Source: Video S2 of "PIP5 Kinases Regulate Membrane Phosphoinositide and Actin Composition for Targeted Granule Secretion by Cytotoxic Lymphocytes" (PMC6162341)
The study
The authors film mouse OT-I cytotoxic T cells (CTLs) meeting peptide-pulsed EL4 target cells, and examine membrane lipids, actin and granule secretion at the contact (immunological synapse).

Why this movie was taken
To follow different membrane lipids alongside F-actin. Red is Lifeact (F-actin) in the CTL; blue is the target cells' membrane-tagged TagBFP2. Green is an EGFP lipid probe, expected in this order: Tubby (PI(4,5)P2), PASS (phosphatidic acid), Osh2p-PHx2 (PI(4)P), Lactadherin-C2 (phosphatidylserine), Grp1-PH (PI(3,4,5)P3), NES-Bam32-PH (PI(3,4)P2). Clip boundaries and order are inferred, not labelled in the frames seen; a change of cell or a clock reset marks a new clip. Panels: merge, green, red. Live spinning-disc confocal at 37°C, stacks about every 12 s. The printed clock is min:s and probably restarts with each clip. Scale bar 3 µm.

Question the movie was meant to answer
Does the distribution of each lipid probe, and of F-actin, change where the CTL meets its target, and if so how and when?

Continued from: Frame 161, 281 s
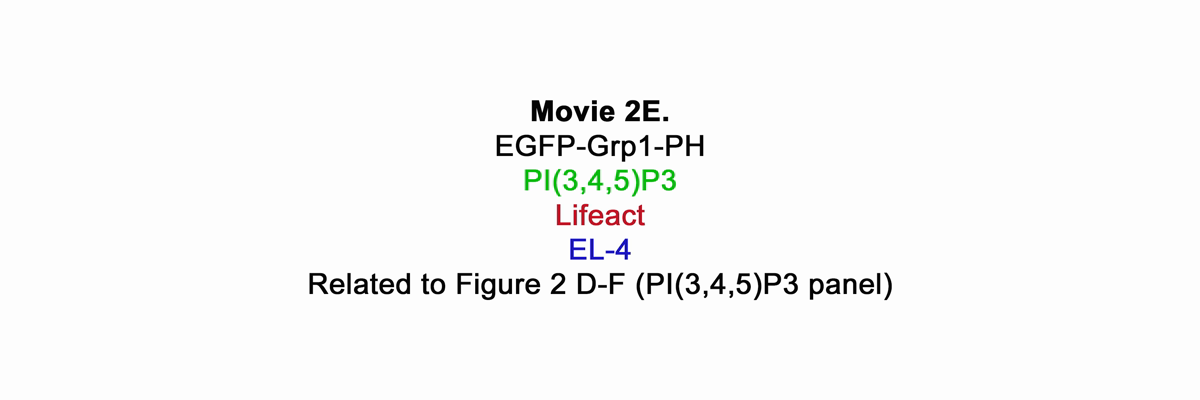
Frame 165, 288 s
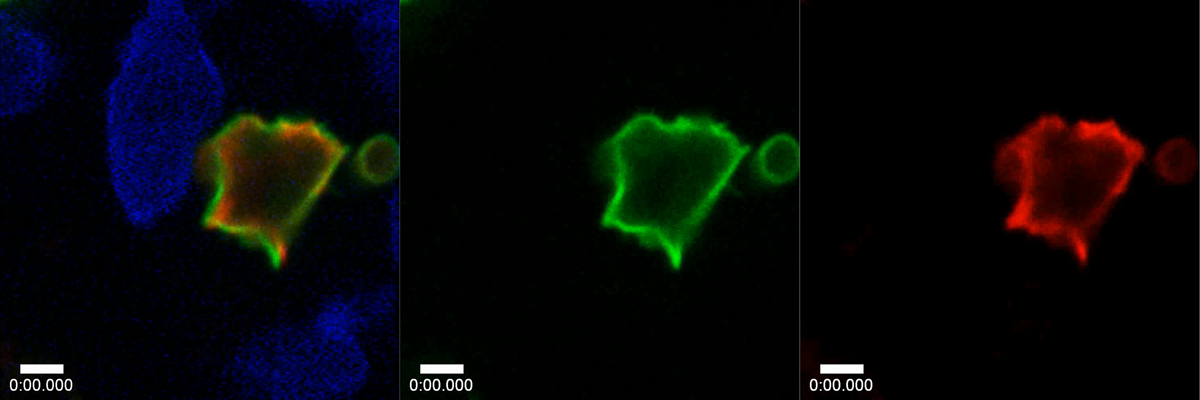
This CTL already holds Grp1-PH at its plasma membrane at clip time 0:00, before any evident mature synapse, so PI3K has probably been active across much of its surface. The probe outlines the whole cell with only weak internal signal, so my expectation of a mostly cytosolic resting probe was wrong here. Cytokine, chemokine or integrin signalling, or early target contact, could supply this PI(3,4,5)P3. Local gain may therefore be harder to detect than loss.

The cell is angular and ruffled, with Lifeact thick at several corners, so actin assembly is not yet focused on one side. Grp1-PH is also strong along the straight rear flank, where Lifeact is thinner, so PI(3,4,5)P3 does not simply dictate actin density.

A faint, blurred lobe carrying both signals reaches toward the adjacent EL4 cell, probably a probing protrusion partly out of focus. It is the likeliest site of engagement, but no flattening or central clearing is visible.

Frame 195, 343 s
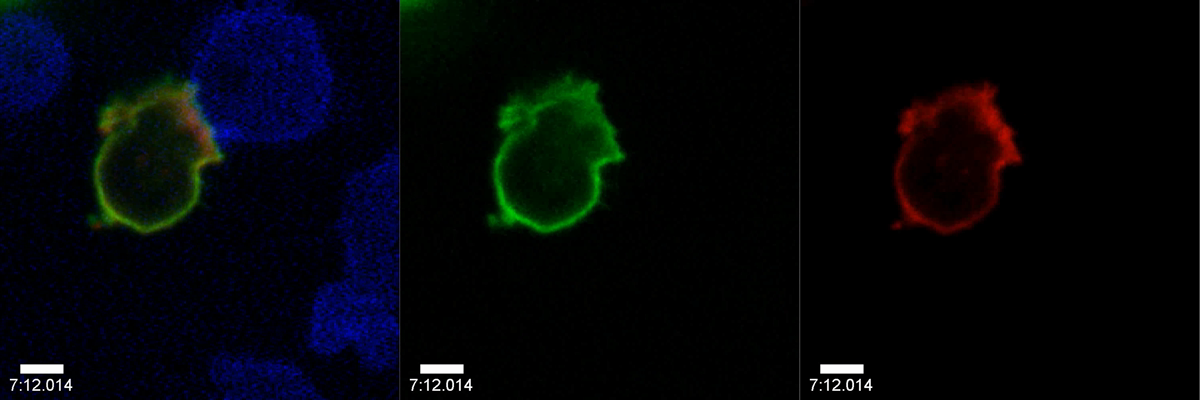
The CTL seizes its target and then loses PI(3,4,5)P3 together with F-actin from the synapse centre, before actin returns. By 0:48 it has pressed its target-facing side against the EL4 cell, and Grp1-PH along this early contact is about 1.4 times the free-membrane level, with Lifeact spanning it. By 1:36 Lifeact is thickest toward the two ends. Both signals are falling at 2:00. From 2:24 to 4:00 two Lifeact-rich arms grip the target around a deep cup whose floor is actin-poor and carries only weak, hazy Grp1-PH, about a third of the free-membrane level or less.

The probe stays strong along the arms and around the rear, so the loss is local. PI3K output probably peaks as the contact forms, then PI(3,4,5)P3 is removed by SHIP-1 or PTEN, or made more slowly as PI(4,5)P2 runs out. Its fall alongside F-actin fits loss of Rac-driven assembly and gives no support to this lipid persisting to hold GAPs at the centre. Steep membrane in the cup may exaggerate the dimming.

From 4:48 Lifeact spreads back across much of the contact, and by 7:12 that side is ruffled with both signals while the rear is smooth. Cortical recovery is likely, although the broad, hazy Grp1-PH suggests a tilted contact, which could mimic it. The target, elongated at first, has rounded up without blebbing.

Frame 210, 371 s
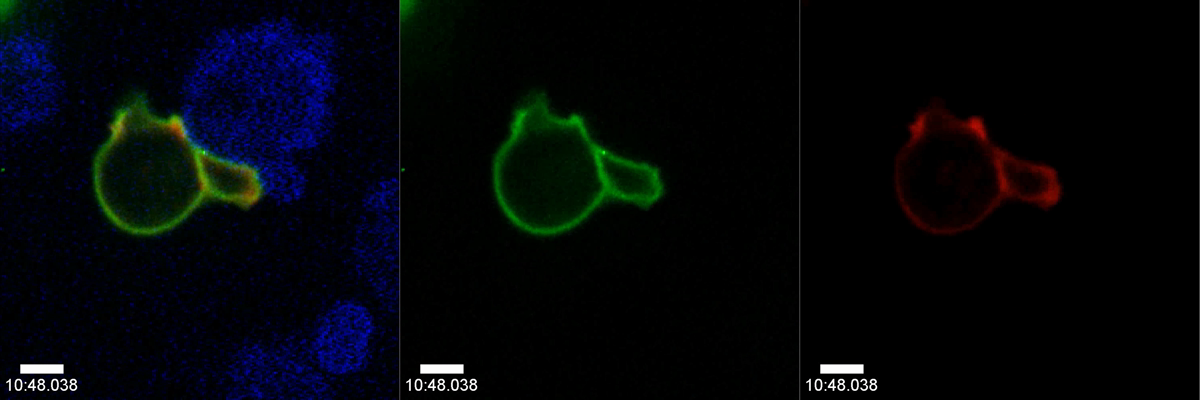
The CTL stays attached and sends a new actin-driven arm along the target, so PI(3,4,5)P3 signalling and edge assembly continue well after the first clearing. By 8:24 most ruffles have subsided, leaving a rounded body and a narrow contact with Lifeact strongest at its two margins. Lifeact also remains continuous between them, about twice the free-cortex level at 8:24 and down to about that level by 10:00, with Grp1-PH close to its free-membrane level. The recovered cortex therefore persists and thins rather than clearing again. From 9:12 the lower margin extends beneath the target, slowly at first, and widens into a lobe by 10:48 with Lifeact concentrated at its tip. Grp1-PH lines this lobe but also the quiet rear, so PI3K output probably permits assembly without placing it.

Both signals also cross the lobe's base. A simple bleb could leave cortical actin there, but the membrane probe suggests a folded lamella, perhaps enclosing a pocket.

The target's outline becomes more irregular, with a bulge at 10:00 and a small lobe by the arm's tip at 10:48. This could be early blebbing, but shape change or another cell is possible, and no death marker is present.

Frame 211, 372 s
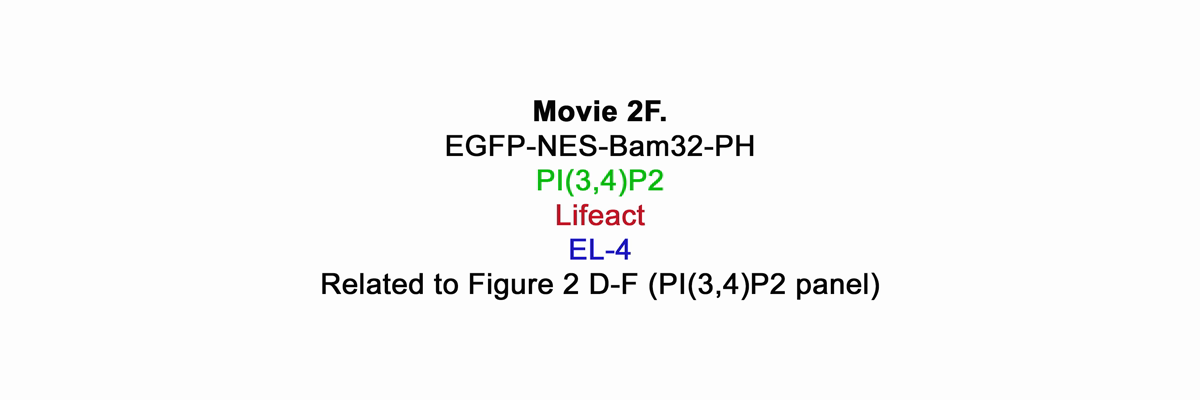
No cell is shown here: the PI(3,4,5)P3 record has ended with the CTL still attached and its actin-tipped arm extended, so whether the target was dying stays unresolved. A title card introduces the last clip, in which EGFP-NES-Bam32-PH reports PI(3,4)P2 alongside Lifeact. This completes the expected probe order.

PI(3,4)P2 lies one step beyond PI(3,4,5)P3. In other haematopoietic cells, SHIP-1 makes it by removing the 5-phosphate, and INPP4 phosphatases degrade it. Because PI(3,4,5)P3 fell at the previous cell's contact, PI(3,4)P2 gain there would point to local 5-phosphatase conversion. If both were low, reduced PI3K output, PTEN activity or rapid degradation would be more likely. Elsewhere PI(3,4)P2 helps recruit lamellipodin, which supports Ena/VASP-driven protrusion, so enrichment at the actin-rich margins would fit such a role.

The Bam32 PH domain can also bind PI(3,4,5)P3, so a pattern matching Grp1-PH would not cleanly separate the two lipids.

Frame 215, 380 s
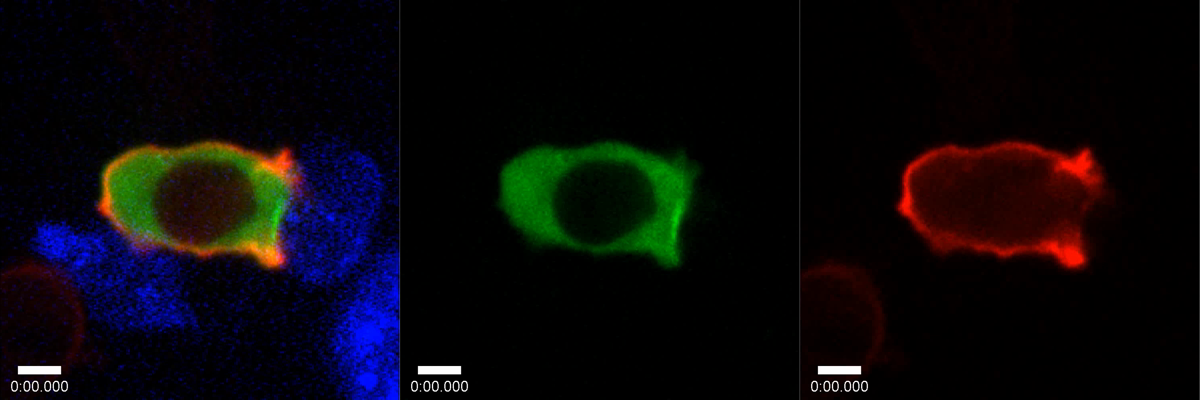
This CTL already has a synapse at clip time 0:00, and PI(3,4)P2 is building up selectively there, where F-actin is sparse. Its target-facing side is slightly concave against an EL4 cell, with Lifeact heaped in protrusions at both margins and low between them. NES-Bam32-PH forms a thin bright line along that actin-poor stretch, mainly its lower half, but is otherwise cytosolic. It is excluded from the nucleus, as its export signal would ensure, and shows no clear enrichment on the rear or flanks.

PI3K is therefore probably signalling at this contact, with SHIP-1 converting its product locally. The probe can also bind PI(3,4,5)P3, although the Grp1-PH cell was labelled all round. Here enrichment avoids the actin-rich margins, so lamellipodin recruitment there gains no support; a role in clearing remains a guess.

The onset was missed, so one frame cannot show whether lipid gain or actin loss came first.

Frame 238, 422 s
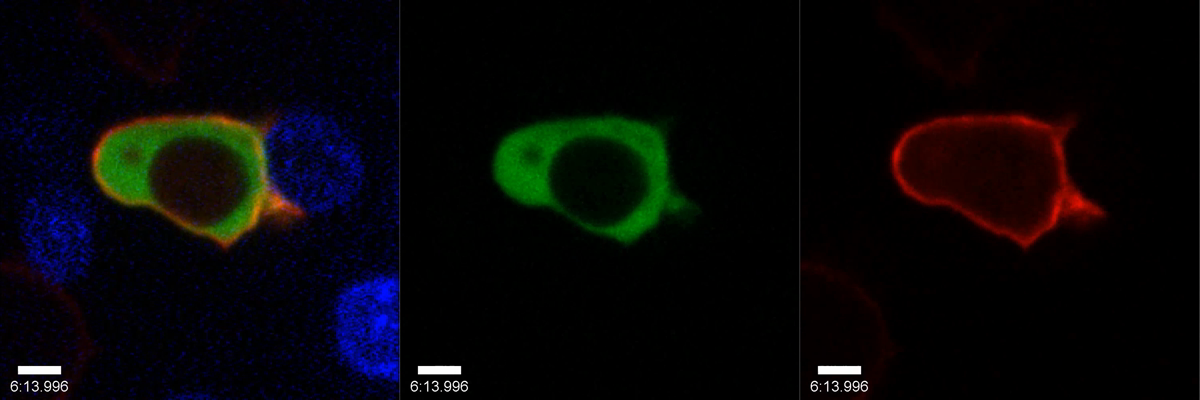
The CTL makes PI(3,4)P2 at its synapse only briefly, and cortical actin returns after the lipid falls. At 0:53 NES-Bam32-PH lines most of the contact between the two Lifeact-rich margins, and it still marks the actin-poor centre at 2:13. By 3:06 the line has gone, leaving mostly cytosolic probe, and it does not reappear. PI3K or SHIP-1 output has probably fallen, or INPP4 phosphatases now outpace it.

Lifeact crosses the contact at 3:06, perhaps partly through tilt, but is again low centrally at 4:00. Clearing can therefore outlast detectable PI(3,4)P2. Lifeact then spreads inward by 4:53 and forms a thin, nearly continuous rim by 6:13 as the marginal heaps shrink to a narrow spike, so cortical recovery is likely here.

The probe's transient, synapse-restricted pattern differs from Grp1-PH in the previous cell, favouring a PI(3,4)P2 signal, though cells may differ. The target stays attached and shows no blebbing.

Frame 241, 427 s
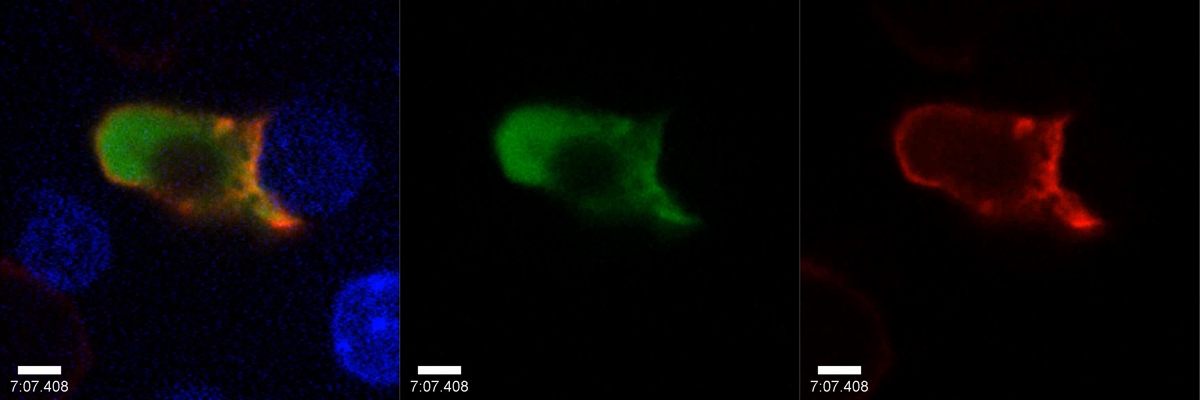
The CTL rebuilds actin at its front rather than settling into an even cortical rim. By 6:40 Lifeact thickens along the contact and gathers in the lower-margin protrusion, and by 7:07 this has widened into a ruffled foot along the target while another patch forms at the upper shoulder. The rear keeps a thin, smooth cortex, so assembly remains biased toward the target. The nucleus and lower flank blur by 7:07, so a changed focal plane probably exaggerates the ruffling, but the contact stays actin-rich in both later images, which supports recovery after clearing.

NES-Bam32-PH stays mostly cytosolic. At 7:07 it weakly follows the contact and the new foot, where it overlaps Lifeact. This could be a small renewed PI(3,4)P2 signal or simply cytosol within folded membrane, and it is unlike the earlier sharp line over the actin-poor centre. Recovered actin evidently does not require that strong lipid signal.

The target remains attached and rounded, without blebbing.

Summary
A CTL that recognises a target turns actin assembly toward it, flattens against it, then clears cortical actin from the contact centre while F-actin persists at the margins. Six CTLs show versions of this, each with a different lipid probe. In the first, a tip protrusion at 1:20–2:13 became a flattened contact by 3:06; PI(4,5)P2 thinned from 3:33, and it and F-actin were gone centrally by 4:27. The phosphatidic acid and phosphatidylserine CTLs had actin-poor contacts by about 3:12 and 2:12. The PI(4)P CTL began attached and cleared actin between 0:00 and 1:16; the PI(3,4)P2 CTL's contact was already actin-poor at 0:00. The PI(3,4,5)P3 CTL formed an actin-poor cup at 2:24–4:00. Actin returned to the centre in several, from 3:47 (PI(4)P), about 5:46 (PI(4,5)P2), 4:48 (PI(3,4,5)P3) and 4:53 (PI(3,4)P2). Other work indicates that PLCγ cleavage and departure of PIP5 kinases remove PI(4,5)P2 (PMC6470250), weakening the cortex. No cell clearly detached, and target death was not established.

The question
Largely answered: F-actin and the lipids change at the contact, in lipid-specific ways.

- PI(4,5)P2 disappears centrally (movie 51 s, clip 4:27–6:13), apparently slightly ahead of F-actin; by 7:33 it is only patchily back, after actin begins to return.
- PI(4)P falls to about two-fifths with F-actin at 1:16–2:31 and recovers with it by 3:47–5:03 (202 s).
- PI(3,4,5)P3 is present all round beforehand, rises about 1.4-fold on the early contact, then falls to a third or less at 2:24–4:00 (343 s).
- PI(3,4)P2 is instead enriched at 0:00–2:13 and gone by 3:06, although actin is still low centrally at 4:00 (380–422 s).
- Phosphatidic acid and phosphatidylserine dim modestly but remain (119–134 and 279 s).

The centre therefore loses three phosphoinositides, gains PI(3,4)P2 and keeps the other two lipids. Each probe was seen in one cell, about every 25 s; tilt confuses some cups and recoveries.

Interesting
1. PI(3,4,5)P3 drops at one actin-poor contact, whereas PI(3,4)P2 is confined to another. SHIP-1 may convert one into the other there, or the cells may differ in activation. I am fairly sure of the patterns, but unsure of the cause. Image both probes in one cell, with PI3K or SHIP-1 inhibition.

2. The first CTL engaged through its smooth tip rather than its ruffled lobe, and the phosphatidic acid CTL through its flank. Target contact may override existing polarity and move actin assembly. I am moderately sure. Track cells before contact, then present peptide-loaded or unloaded targets to either end.

3. Late protrusions formed along attached targets: an arm at 9:12–10:48 in the PI(3,4,5)P3 CTL and a foot by 7:07 in the PI(3,4)P2 CTL. They could renew grip or begin a search for another target. I am fairly sure they formed, though focus may exaggerate the foot, and unsure of their function. Follow cells longer with a target-death reporter, and inhibit Arp2/3 after clearing.

